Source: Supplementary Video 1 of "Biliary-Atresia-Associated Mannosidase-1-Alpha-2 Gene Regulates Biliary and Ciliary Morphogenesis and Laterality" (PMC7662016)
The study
The authors look for genes linked to biliary atresia, a childhood bile duct disease, and test the candidate Man1a2 (an enzyme that trims mannose from glycoproteins) in zebrafish, mice and cultured mouse airway cells. The airway cultures stand in for the embryonic node, where motile cilia help set left-right patterning.

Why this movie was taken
It is the control for a knockdown experiment. Mouse tracheal epithelial cells were transfected with siRNA, then placed in suspension culture to regrow cilia (reciliation). The text links this movie to scrambled siRNA, which targets no gene; its companion, Video 2, shows cells given Man1a2 siRNA. The supplement caption does not itself name the treatment, so the control identity comes from the text and file number. Single panel, greyscale videomicroscopy; no fluorescent marker is described. 188 frames, 640 by 480 pixels. Frame interval, playback speed and scale are not given, and no clock or scale bar is visible in the frames shown.

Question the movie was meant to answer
What are the cilia like on these control cells, and do they move, and if so how?

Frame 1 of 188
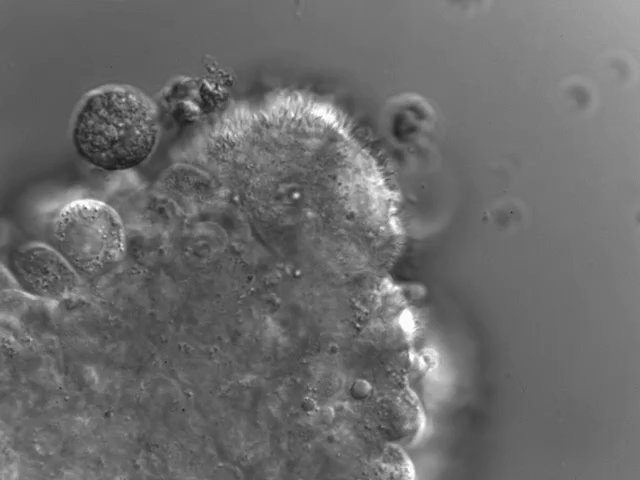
These mouse tracheal epithelial cells have clumped in suspension, and those on the rounded lobe carry a dense fringe of short, hair-like cilia on their free surface, facing the medium. The label-free contrast comes from refractive differences, so the cilia show as fine bristles along the lobe's crest and outer flank. The rest of the aggregate's edge is mostly smooth, with rounded, bulging cells, so ciliation is patchy. Airway epithelium normally mixes multiciliated with secretory and basal cells, and some of these cells may not have regrown cilia. The loose granular spheres beside the clump are probably detached, possibly dying cells.

In other work, each multiciliated cell docks many basal bodies at its apical membrane and extends an axoneme from each. Dynein arms then use ATP to slide the microtubule doublets, bending the cilium in repeated power and recovery strokes. Nodal cilia, which these cultures stand in for, are usually single and rotate, so the match is in motility machinery rather than beat shape.

This is probably the scrambled-siRNA control, setting the baseline for Man1a2 knockdown. Cilia are clearly present. The bristles lean at varied angles, which would fit cilia caught at different stroke phases, but one frame cannot show that they beat.

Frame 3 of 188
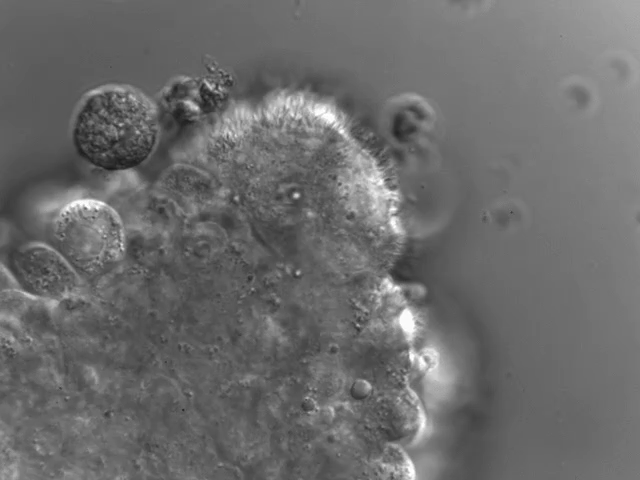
The cilia on the rounded lobe are moving, most likely under their own power. Over these three frames the bristles along the crest and outer flank change lean and grouping, and on the outer flank they end up standing out more distinctly from the surface. The cell bodies beneath and the spheres beside the clump stay in place, so drift of the aggregate or bulk flow of medium would not easily explain a change confined to the fringe.

Passive wobble should be small in a stiff axoneme, so dynein-driven bending is the likelier cause. This strengthens the earlier suggestion that the varied angles were stroke phases, and suggests that at least some regrown axonemes have working motors in these probable control cells. Three frames do not show a full return to the starting position, so rhythm, stroke direction and coordination between neighbouring cells remain open, and the unknown frame interval rules out a beat frequency.

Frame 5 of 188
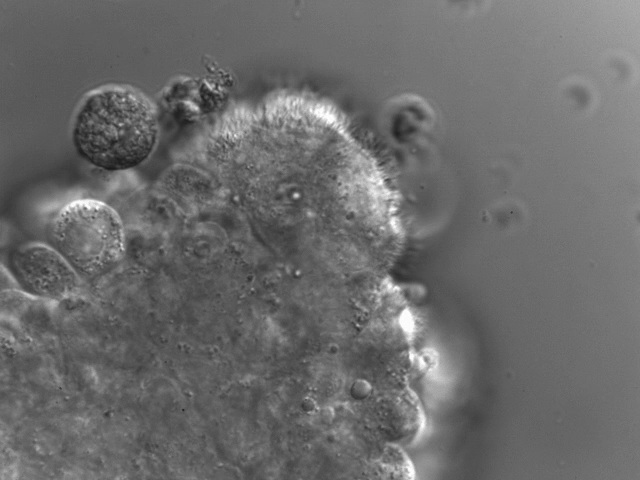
The cilia continue to shift in small steps while their cells stay anchored, which fits local bending of the axonemes. At the lower outer flank, beside the notch, cilia that were only a faint blur now show as separate bristles reaching into the medium, and along the crest the tufts regroup so that a narrow gap opens between them. The whole image also sharpens, so the greater distinctness of the bristles, here and in my previous note, is weaker evidence than their changes in lean and grouping.

Neighbouring tufts do not change together and no wave of bending crosses the lobe, so I see no sign of metachronal coordination yet. Without the frame interval, a fast beat sampled too slowly could look just like this. The loose cells beside the fringe hold position, so any flow the cilia drive is too weak, too local or too brief to move them here; some may also be stuck down.

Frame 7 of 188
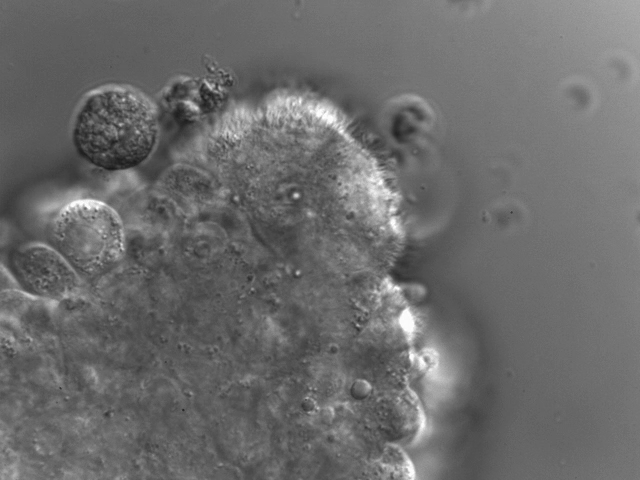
The cilia keep making small local movements while their cells stay anchored. On the upper outer flank, bristles change lean and bunch into slightly different clusters, and cilia on the crest and farther down the flank rearrange to a similar degree, so the motion is spread along the fringe. The cell bodies stay about equally sharp, so focus explains less of the change than before, and dynein-driven bending remains the likelier cause. The excursions over these two frames are small and no full stroke can be followed. Because each arrangement leads smoothly into the next, the frames may simply cover a small part of a longer stroke, although low amplitude is also possible.

The slit beside the crest, which opened by frame 5, is still there. It lies between the crest and the shoulder tuft next to the attached clump of debris, so it may mark a boundary between neighbouring multiciliated cells, with the cilia at its edge setting how wide it looks. There is still no travelling wave, and the loose cells nearby stay put, so coordinated beating and effective fluid transport remain unshown.

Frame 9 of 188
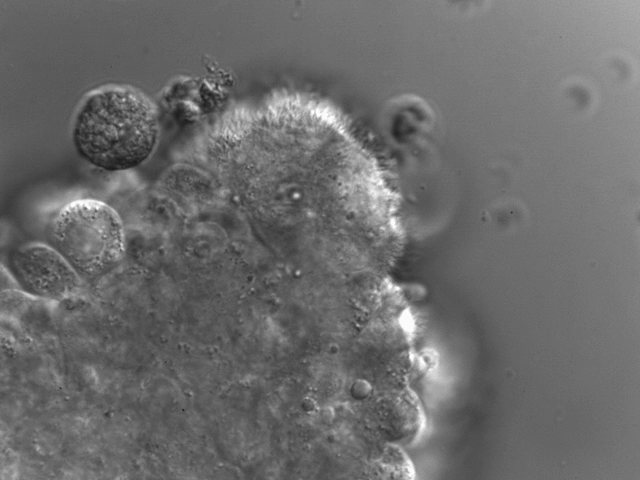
The cilia on the crest now make the clearest movement. Their tips, which in frame 7 merged into a fairly even, hazy rim, separate over two frames into distinct points projecting into the medium. The cell surface beneath and the loose cells nearby stay fixed and similarly sharp, so the change lies in the cilia themselves. Axonemes probably bent to a more upright or splayed position, or swung their tips into the focal plane; either would fit dynein-driven sliding.

The outer-flank cilia keep moving as much as they did in the previous interval, so both regions are active at once, each rearranging in its own way. The slit beside the crest has narrowed again, probably because cilia at its edge leaned into it. Different groups of cilia therefore seem to be at different points of their cycles, but this does not establish an ordered metachronal wave. The crest tips have not yet been seen swinging back, so a complete beat cycle is still undemonstrated, and the small displacement probably reflects the short interval as much as the amplitude.

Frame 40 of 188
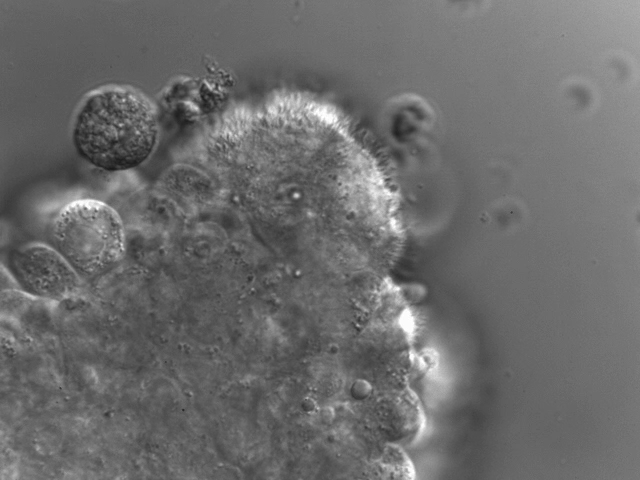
The cilia are beating: over these 31 frames they lean, bunch and spread, then swing back, while their cells stay fixed. One cycle takes about 30 frames on the crest, so by frame 40 the cilia at its shoulder-side edge are again arranged much as at frame 9. On the upper outer flank a cycle takes only about 19 frames, so those cilia end near the opposite posture. Each position leads smoothly to the next, which favours continuous dynein-driven bending followed well by the frames over a faster beat sampled too sparsely. Tips swing through roughly half to a whole visible cilium length, so the strokes are broad, and they looked short earlier only because two frames cover a small part of one.

Not every cilium takes part. The shoulder tuft across the slit, next to the attached debris clump, carries clear bristles that stay almost still, with only faint flicker near their bases. Those axonemes may be immature, jammed by debris, or pointing partly along the line of view. The slit widens and narrows as crest cilia sweep into it. Nearby loose cells barely move, so no net transport is visible.

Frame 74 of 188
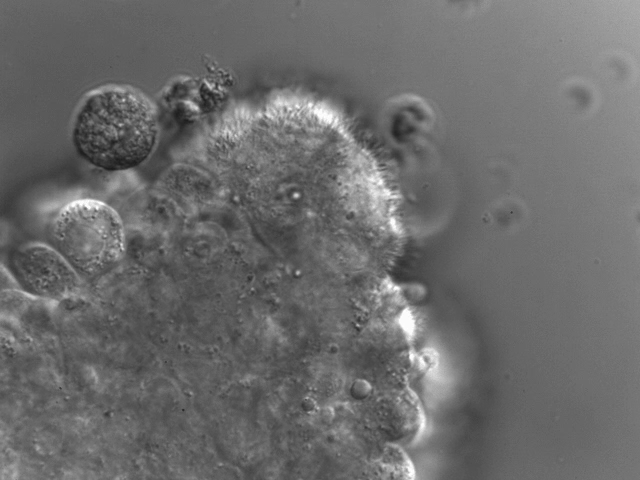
The cilia are still beating, so the motility is sustained rather than a brief burst. In these 34 frames the crest completes slightly more than one cycle and the upper outer flank nearly two, while the cell surface stays fixed. Over the last eight frames the mid-crest cilia lean back from the outer flank toward the shoulder. The outer-flank cilia, about half a cycle on, have moved to nearly the opposite posture and end more separate and splayed. Continued bending probably reflects ATP still reaching axonemal dyneins. Because neighbouring stretches of the lobe keep different periods, they cannot hold a fixed phase relation, which suggests that separate cells or groups of cells set their own pace.

The shoulder tuft remains almost still beside its beating neighbours, so the contrast between them is not a pause of a single cycle. Ciliary length and coverage show no clear change, and the slit between these two groups stays in place while crest cilia sweep in and out of it. The cells neither round up nor detach. The loose cells nearby remain almost in place, so this interval adds evidence for durable motility in these probable control cells, but not for effective fluid transport.

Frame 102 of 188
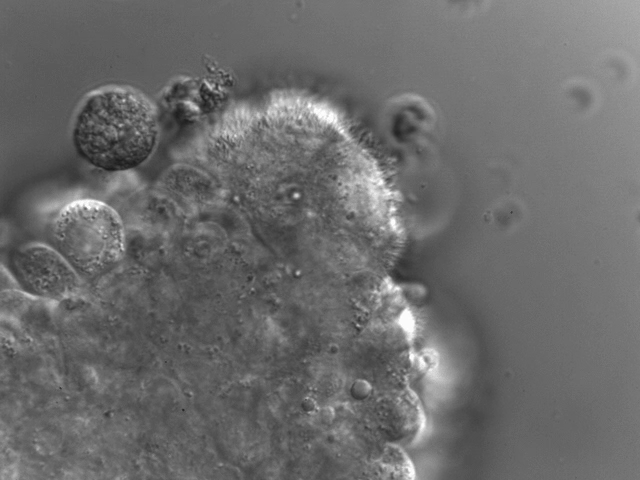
The regrown cilia are still beating with broad, repeated swings, and motility in these probable control cells shows no decline. These 28 frames span about one cycle of the crest, whose cilia sweep toward the outer flank, reverse at about frame 95, and lean back again as at frame 74, changing from distinct bristles to a denser rim. The upper outer flank passes through about one and a half of its shorter cycles, its bristles changing lean and grouping against a fixed cell surface. The two regions therefore slip past each other in phase, and no travelling wave crosses the lobe. This fits dynein-driven bending paced locally, with little coupling between regions.

Ciliary length and coverage are unchanged, with no sign of shedding or of the lobe coming apart, and the shoulder tuft is still almost motionless. The larger loose cells remain in place. Fine specks in the medium beside the outer flank, one of them about a cilium length from the tips, stay close to where they were at frame 74 and only jitter. If these specks are free, strong one-way flow past them is unlikely, but they may be attached to the out-of-focus cell nearby.

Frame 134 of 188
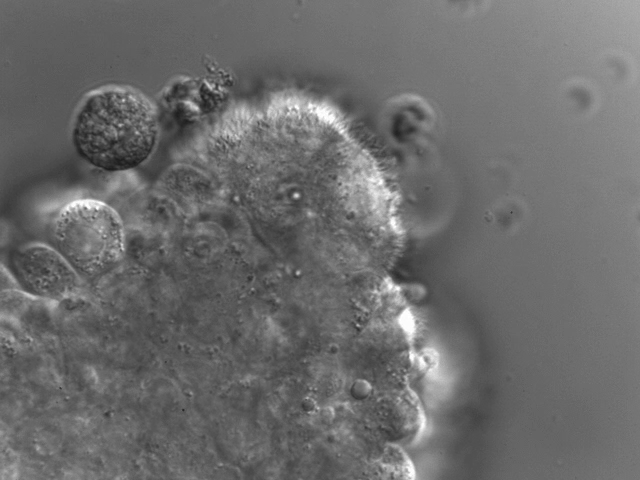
The regrown cilia are still beating, and the epithelium that carries them is unchanged, so motility in these probable control cells lasts through this interval too. The crest makes about one more cycle in these 32 frames. Over the last eight, which is about a quarter of its cycle, its cilia lean back toward the shoulder and go from a fairly even, hazy fringe to one with distinct bright points. For the upper outer flank eight frames is nearly half a cycle, and its bristles end in a clearly different lean and spacing. The cycle lengths seen earlier still hold in each region, so these differences come from steady local rhythms rather than an erratic beat.

Ciliary length and coverage are preserved, so dynein-driven bending is probably continuing without shedding or obvious energy failure. Bristles of the shoulder tuft still hardly move, although crest cilia sweep through the slit beside them. The fine specks beside the outer flank are both still there, within a fraction of a cilium length of their frame 102 positions, and the larger loose cells stay nearly fixed. Effective transport is therefore still unshown, although attached particles would not report flow.

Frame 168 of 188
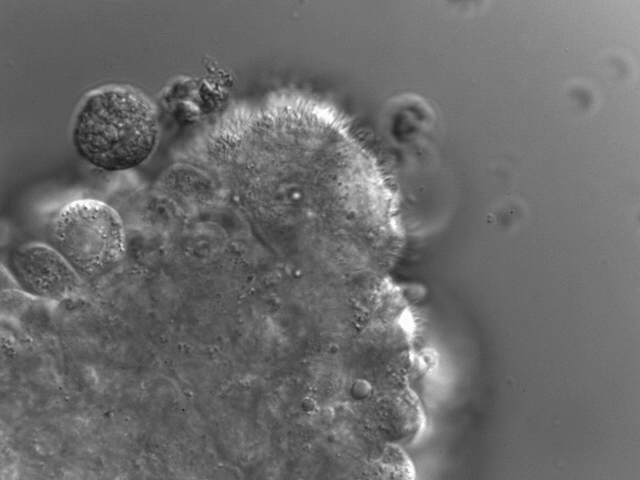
The regrown cilia are still beating and the epithelium beneath is essentially unchanged, so motility in these probable control cells lasts into the last part of the movie. Cilia on the upper outer flank show the bending best: bristles that are splayed at frame 160 gather with their tips curved together by frames 166 to 168, while their bases stay anchored. That is a little under half of this region's cycle, which still takes about 19 frames. Crest cilia move just as clearly, but in eight frames cover only about a quarter of their longer cycle, leaning back toward the shoulder. The two regions therefore differ mainly in pace, which fits dyneins cycling in locally paced groups of cilia.

The shoulder tuft remains the exception, its bristles staying almost fixed. Ciliary length and coverage are preserved, with no shedding or rounding up. The fine specks beside the outer flank and farther out are almost where they were at frame 134, and the larger loose cells also hold position. That argues against strong, steady flow if the specks are free, but weak flow close to the cilia could still exist.

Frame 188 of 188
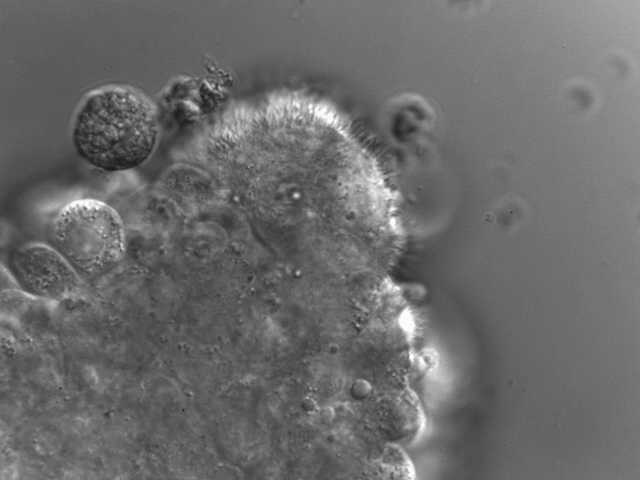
The regrown cilia are still beating as the movie ends, with no visible decline. These 20 frames are about one cycle of the upper outer flank, and its cilia come back close to their frame 168 arrangement after swinging away in between. The crest covers only about two-thirds of its cycle: its cilia swing toward the outer flank, reverse at about frame 183, and end in a different, more separate arrangement. Each region still follows its own steady rhythm, and I see no travelling wave crossing the lobe.

Ciliary length and coverage remain the same, so these probable control cells appear to keep both their axonemes and the energy supply for motility throughout. The shoulder tuft stays almost still to the end, which energy supply to the aggregate as a whole would not explain. The fine specks and the larger loose cells have barely moved, leaving useful fluid transport unshown.

The baseline for the knockdown comparison is therefore dense, patchy cilia that mostly beat rhythmically, with at least one tuft that does not. True beat frequency remains unknown without the frame interval, stroke shape is only partly resolved, and this movie alone cannot show what Man1a2 contributes.

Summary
Mouse tracheal epithelial cells, probably the scrambled-siRNA control, form an aggregate whose rounded lobe carries a dense fringe of cilia facing the medium. In other work, axonemal dyneins use ATP to slide microtubule doublets and bend each cilium about its anchored base.

Cilia are present at frame 1 and have changed lean and grouping by frame 3. They then beat rhythmically to frame 188 with no decline, above a stationary cell surface. The rhythm depends on place: about 30 frames per cycle on the crest, 33 at its shoulder-side edge, 18 to 20 on the upper outer flank, 27 on the mid flank and 32 on the lower flank. Each value holds through the movie. Tips swing through roughly half to a whole visible cilium length. One tuft on the shoulder, beside the attached debris clump, stays almost still throughout.

Ciliary length, coverage and the cells beneath stay essentially constant. Larger loose cells and fine specks near the fringe barely move, so no fluid transport is shown.

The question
The movie largely answers this. The cilia are short, dense and confined to parts of the aggregate, and most of them beat. Dynein-driven bending is the likeliest cause, although no inhibitor or immotile control is shown here. The motion is smooth from frame to frame and has a steady period in each region, so a faster beat disguised by sparse sampling is unlikely.

Beat frequency in hertz needs the frame interval. If filming was at 200 frames per second, as in a similar reciliation protocol (PMC7464104), these cycles would be about 6 to 11 Hz, within the 3 to 15 Hz reported for reactivated mouse tracheal cilia as pH rises (PMC11312401). That rate is my assumption. I could not reliably separate a power stroke from a recovery stroke, because tips and lower parts of the cilia gave different stroke timing. No metachronal wave crosses the lobe, though a short stretch of crest hints at a delay toward the outer flank. Cilia in Video 2 also move, but their motion changes the image less and shows no clear shared period; unknown frame intervals and different focus prevent a fair comparison, so Man1a2's role stays open.

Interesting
First, neighbouring stretches beat at different but steady rates, the upper flank about 1.6 times as fast as the crest. They may be separate cells that set their own pace and are weakly coupled. I am confident of the rates per frame, but not of the cause. High-speed imaging at a known rate, with cell borders labelled, would test whether rate follows cell boundaries.

Second, the shoulder tuft hardly moves although crest cilia sweep through the slit beside it. Its axonemes may be immature or lack working dynein, the debris may jam them, or they may beat along the line of view. I am confident of the stillness, but its cause is a guess. Staining for DNAH5 and acetylated tubulin, or washing the debris away, would help. Such tufts in a control also mean that knockdown should be judged by the fraction of motile cilia.

Third, loose cells and specks close to beating cilia only jitter. The cilia may generate little directed flow, perhaps because regions beat at different rates, or the particles may be stuck. I am confident of the stillness, but unsure what it says about flow. Tracking fluorescent beads near the fringe, with and without a dynein inhibitor, would measure transport directly.

